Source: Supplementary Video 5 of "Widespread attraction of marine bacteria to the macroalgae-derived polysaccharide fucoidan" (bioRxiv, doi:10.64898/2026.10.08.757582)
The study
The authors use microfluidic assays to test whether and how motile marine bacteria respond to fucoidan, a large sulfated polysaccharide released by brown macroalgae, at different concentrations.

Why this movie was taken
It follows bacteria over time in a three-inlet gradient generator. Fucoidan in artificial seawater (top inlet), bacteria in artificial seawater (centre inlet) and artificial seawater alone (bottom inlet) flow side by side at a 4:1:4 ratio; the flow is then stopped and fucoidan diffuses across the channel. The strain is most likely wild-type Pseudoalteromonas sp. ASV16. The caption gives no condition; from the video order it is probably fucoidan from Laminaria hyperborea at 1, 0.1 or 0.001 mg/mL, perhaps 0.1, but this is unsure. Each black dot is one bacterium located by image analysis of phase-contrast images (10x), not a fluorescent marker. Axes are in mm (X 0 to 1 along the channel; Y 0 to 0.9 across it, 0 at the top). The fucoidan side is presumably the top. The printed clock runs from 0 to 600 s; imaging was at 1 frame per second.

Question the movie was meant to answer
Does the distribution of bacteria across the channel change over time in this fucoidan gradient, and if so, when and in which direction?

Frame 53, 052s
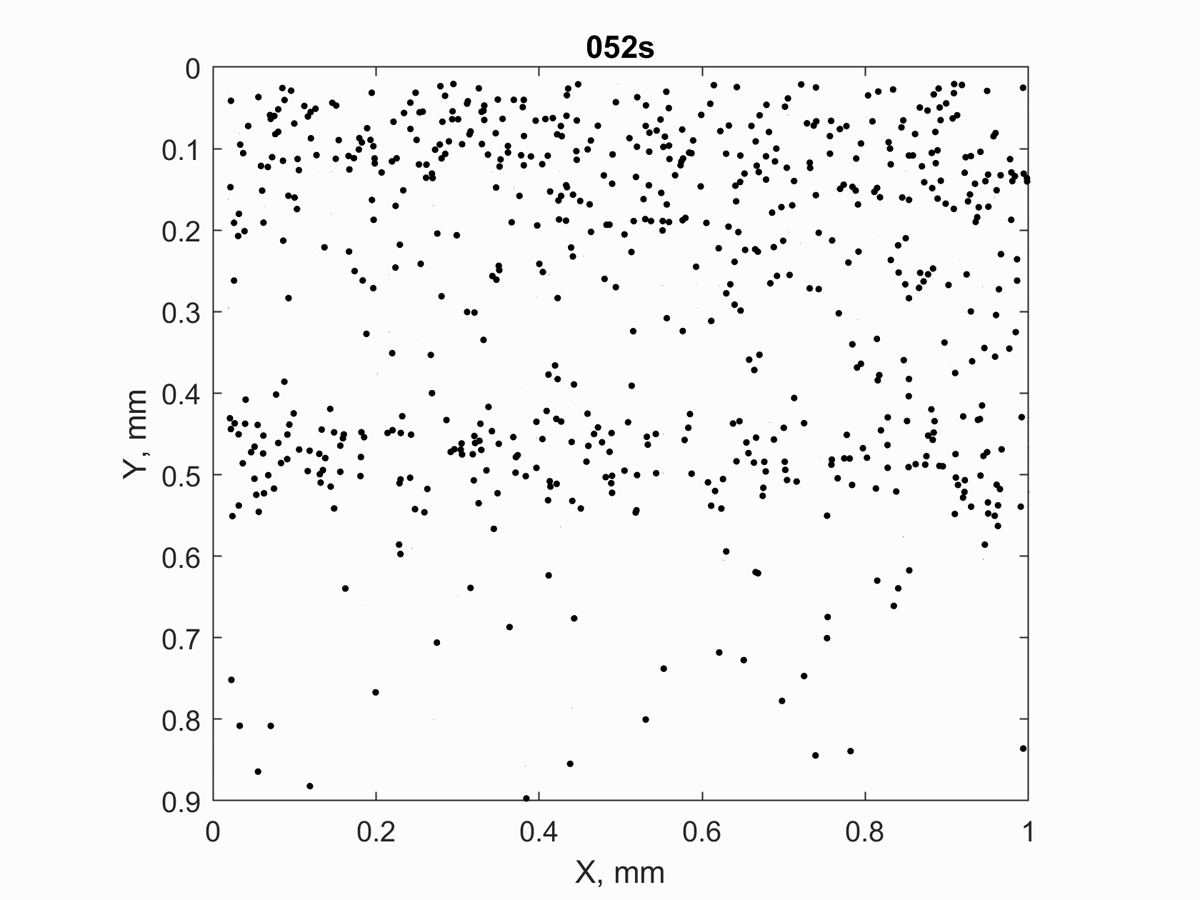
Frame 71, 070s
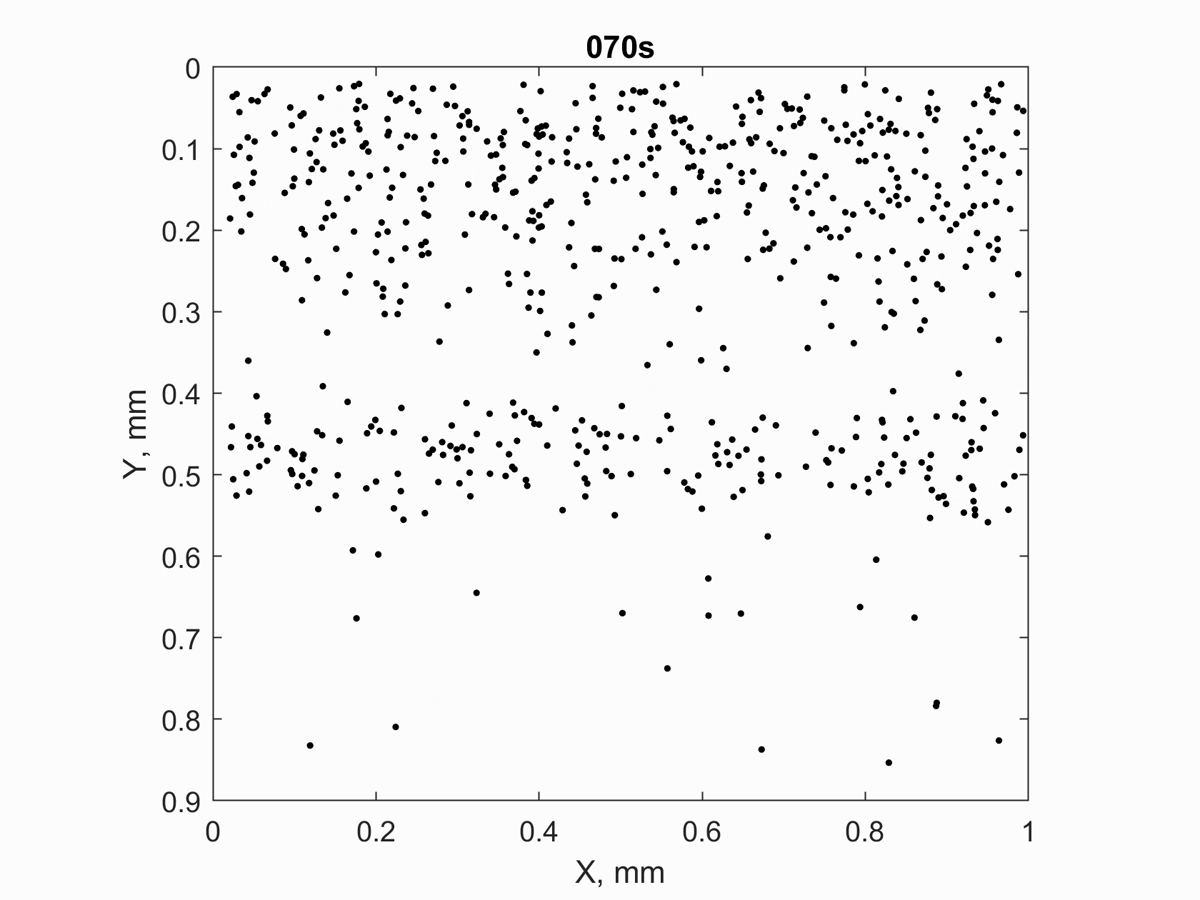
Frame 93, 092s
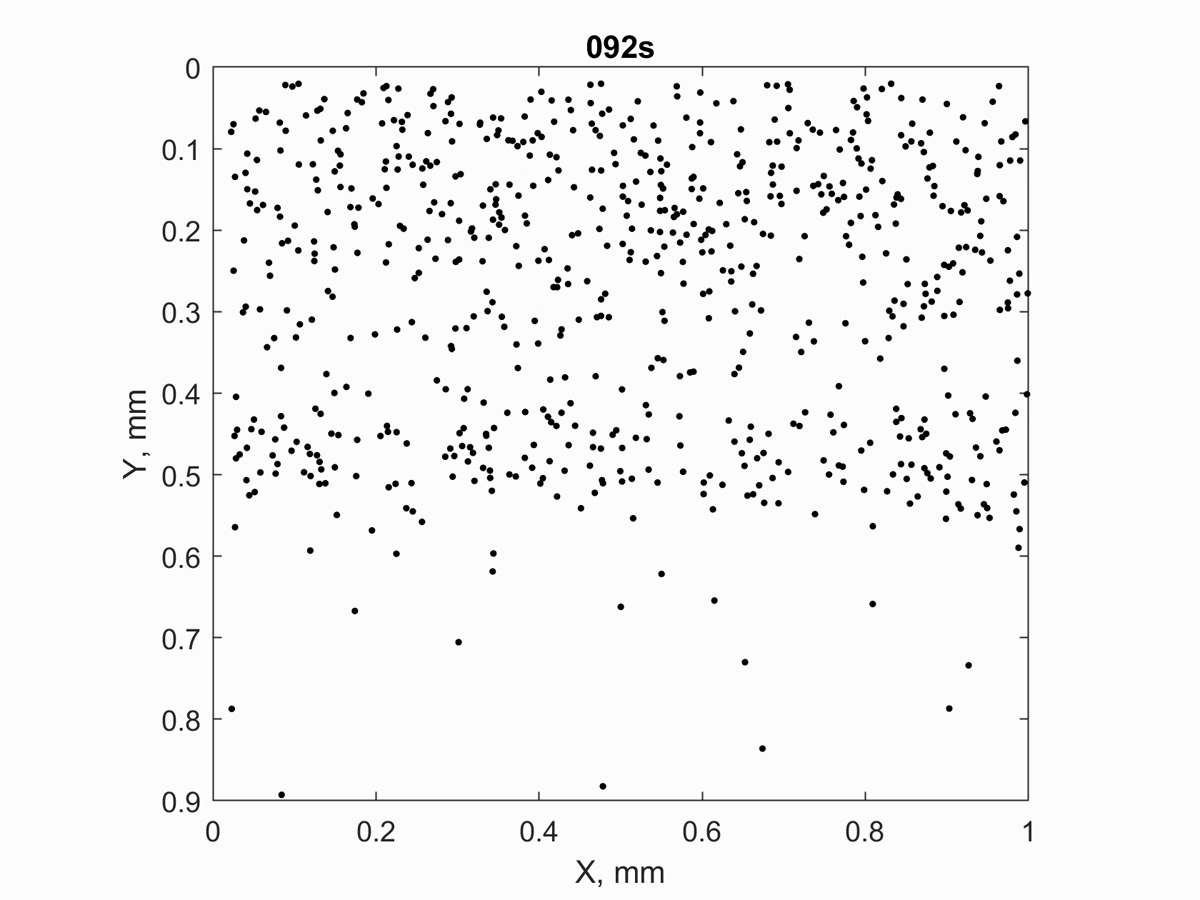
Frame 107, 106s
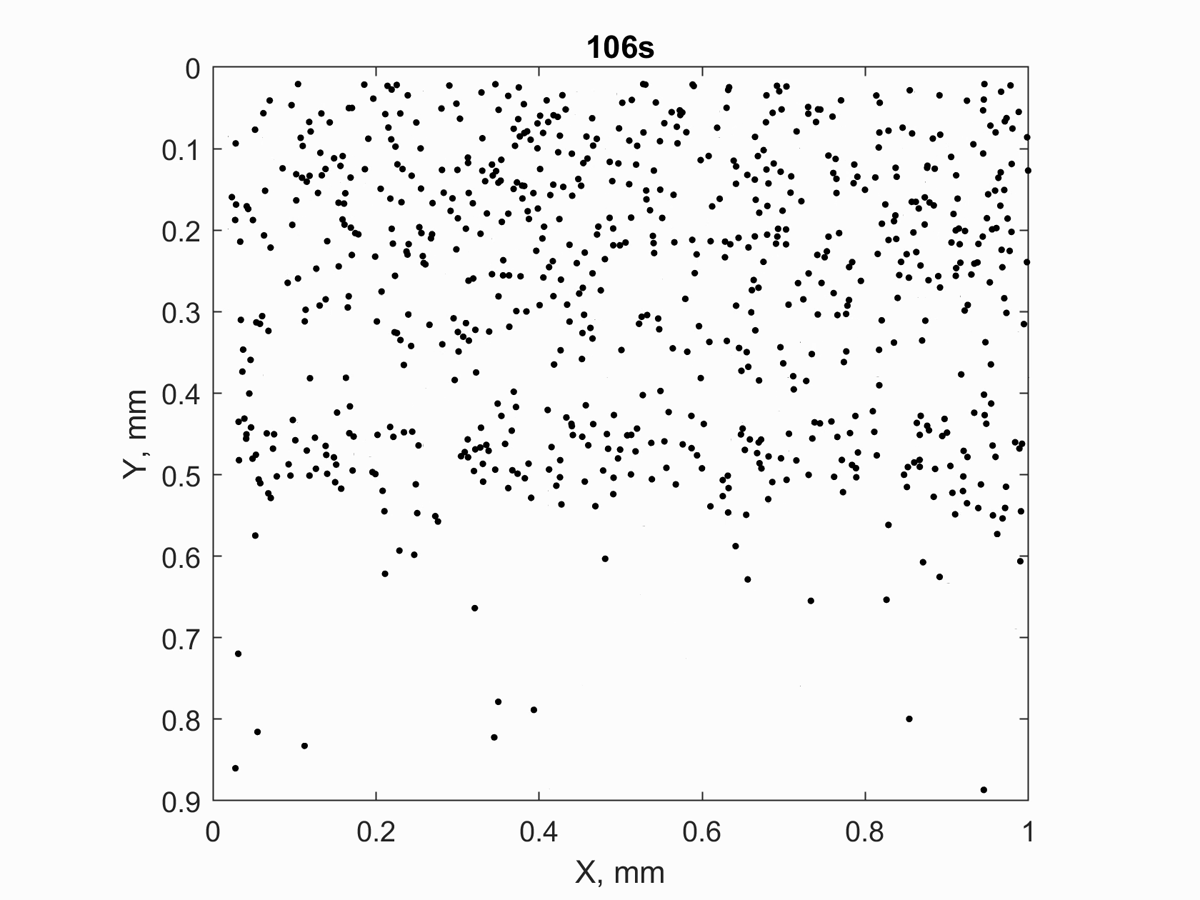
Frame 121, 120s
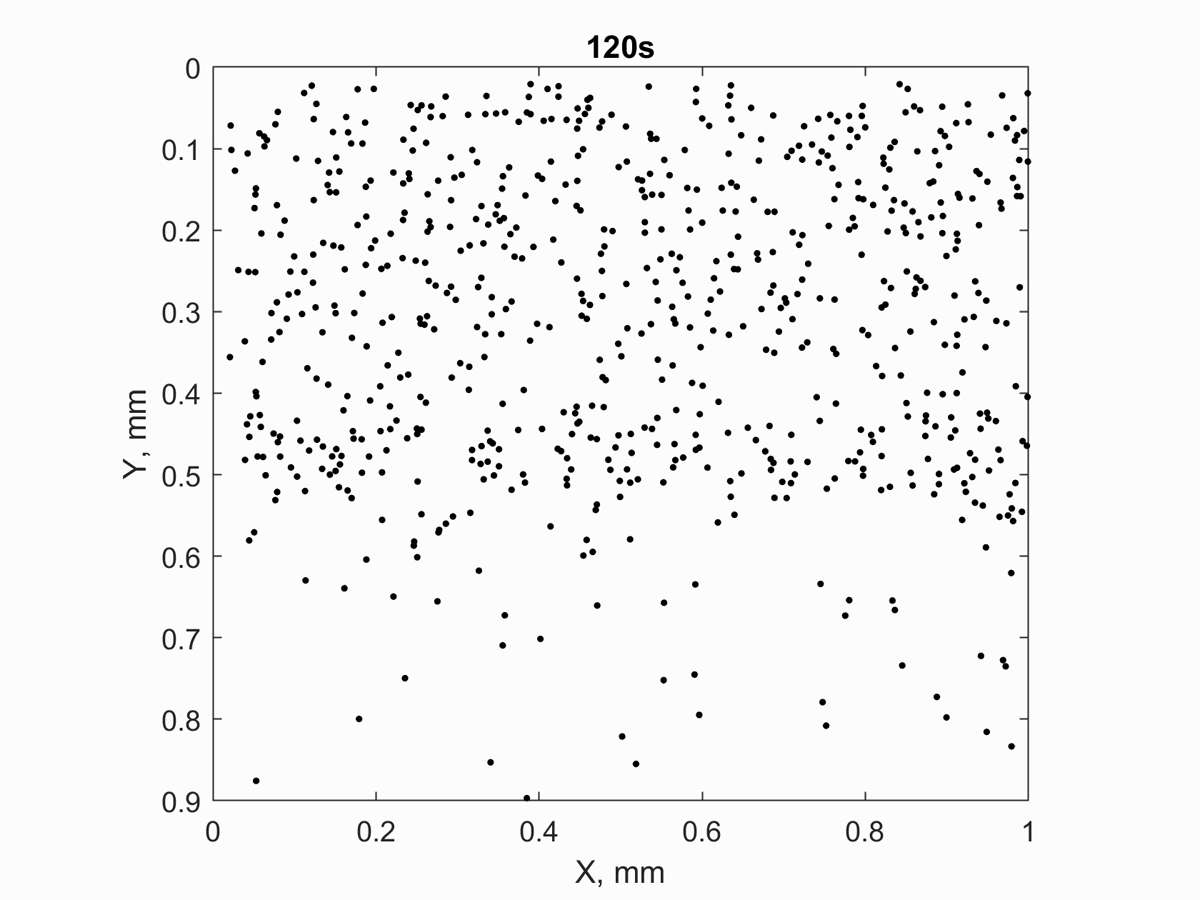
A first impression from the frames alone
The exclusion boundary lies on the seawater side of the bacterial stream, not at the original fucoidan interface. Seen: from 52 to 106 s cell density falls almost to zero just beyond the seawater-facing margin of the band. Established: in a 4:1:4 layout the initial fucoidan edge should meet the opposite margin of the stream, about 0.1 mm away, and a large polymer should spread only tens of micrometres in this time. Inference: the boundary may be set by something else, such as a faster-diffusing companion molecule, material released by the dense bacterial stream, or a salt or pH difference between bacterial medium and seawater. Non-motile cells in the band could also hide the real place where swimmer density falls.

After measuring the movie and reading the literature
The apparent wall is mostly a non-swimmers' stripe
The sharp edge where bacteria seem to stop on the seawater side is mainly the edge of a stripe of non-swimming cells left where they were injected, while most swimmers have already gathered well inside the fucoidan side.

The first reader saw bacteria vanish just beyond the seawater edge of the central stripe and asked what hidden boundary stops them there. The drop is real for the dots: between 52 and 108 s density falls about twentyfold at 0.532 mm. It is not where most swimmers stop.

The decisive test, following single swimmers to where they turn, could not be run at the 2 s spacing decoded here. What could be tested is who makes up the stripe. After its slow drift along the channel is removed, about three quarters of its cells are in the same place two seconds later, in 29 of 29 frames (4,436 cell-frames), against 1% near the top wall and 5% in the gap and the lower half. The match decays with time exactly as passive diffusion would make it (0.48 um2/s, non-swimming fraction 0.77). This block keeps edges near 0.42-0.43 and 0.53-0.54 mm for most of the ten minutes, close to the flanks of the injected stream, whether the seawater side is empty or refilled.

Without these cells the boundary moves. At 52-70 s moving cells fall from 32 to about 4 per 20 um before the stripe is reached, and their half-maximum lies at 0.19-0.35 mm in 29 of 29 frames. It then descends, passing the original fucoidan edge only after about 120 s.

Some measurements go the other way. Cells that could not be matched also step down at the stripe's edge, from 5.6 to 1.8 per 20 um in 29 of 29 frames. Missed non-swimmers would produce this, but a small swimmer boundary is not excluded. In Video 6 only about half of the band is non-swimming, so the account is firmest for Videos 4 and 5. In Video 2, where cells move away from fucoidan, the stripe remains and the seawater side is not emptied.

The physical premise is also too strong. Labelled fucoidan from another alga reaches roughly 14% of its starting level at 0.555 mm by 60 s, read by eye. Cells were washed in artificial seawater, which makes a medium mismatch unlikely.

The paper plots this picture in Fig. S7C and implies a non-motile remainder; Fig. S10 adds no position. Why these cells do not swim, and what empties the seawater half, are inferred, not shown. I score the finding low: a caution against reading the stripe's edge as a response boundary.

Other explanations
1) A true but minor swimmer boundary near 0.56 mm on top of the non-swimmer edge (about 8%). For: unmatched cells 5.6 to 1.8 per 20 um (29/29 frames); also 5.7 to 1.0 in Video 4 (29/29) and 23.8 to 16.3 in Video 6 (56/57). Against: the step coincides with the edge of the non-swimmers, whose missed detections land in the same count. Among causes, fucoidan itself is adequate: Fig. 3D shows labelled F. vesiculosus fucoidan at about 0.14 of C0 at 0.555 mm at 60 s and 0.21 at 120 s, read by eye; D = 40 um2/s gives 0.06-0.12 at 0.55 mm at 60-106 s. So the premise of only tens of um is too strong. The L. hyperborea profile was not measured.
2) Faster companion molecule (about 3%). Against: 400 um2/s gives 0.31 at 0.55 and 0.24 at 0.60 mm at 60 s, no edge; fucoidan was purified and ethanol-desalted. Not excluded by a tracer.
3) Material released by the dense stream (about 2%). Against: in Video 2 the same kind of stream does not deplete the seawater side (coverage 325-362 beyond the band against 412-422 in it, 52-108 s). Not tested directly.
4) Salt or pH mismatch (about 2%). Against: cells washed three times and resuspended in ASW.
5) Plot artefacts: axis ticks were masked; drift is along x; the view stops at 0.9 of 1 mm, so cells at the bottom wall are unseen. None moves the edge.

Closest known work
Nearest opened: PMC10700628 (passage only), polysaccharide chemotaxis in marine bacteria; it classes cells under 12 um/s as non-motile when tracking. Same: a non-motile fraction is expected and handled. Differs: that passage does not concern a leftover band in a gradient generator.
PMC11393045 (opened, passages): three-stream stop-flow assay in a 1 mm channel. Same layout; no passage found on a residual non-motile band.
PMC11194826 (opened, passages): microparticles move down polyelectrolyte gradients; bears only on the Video 4 by-product and is opposite in direction.
PMC7960630 (abstract only): chemotaxis plus chemokinesis model.
Left as new: nothing biological, only the measurement that about 77% of this movie's band is non-swimming. Six searches, so absence from print is weak evidence.

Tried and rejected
Stationary-cell test without registration flickered because the band drifts in x; replaced by the registered test. Axis ticks masked. Zero-lag extrapolation per bin is noisy (main 0-12 per 20 um inside the band) and is not used for claims. Tracking swimmers was not possible at 2 s spacing. Videos 1 and 2 are too crowded for cell matching; only dot coverage was used. My first wording, that the same sharp edge appears in all four movies and that swimmers had fallen tenfold, was too strong and is corrected.

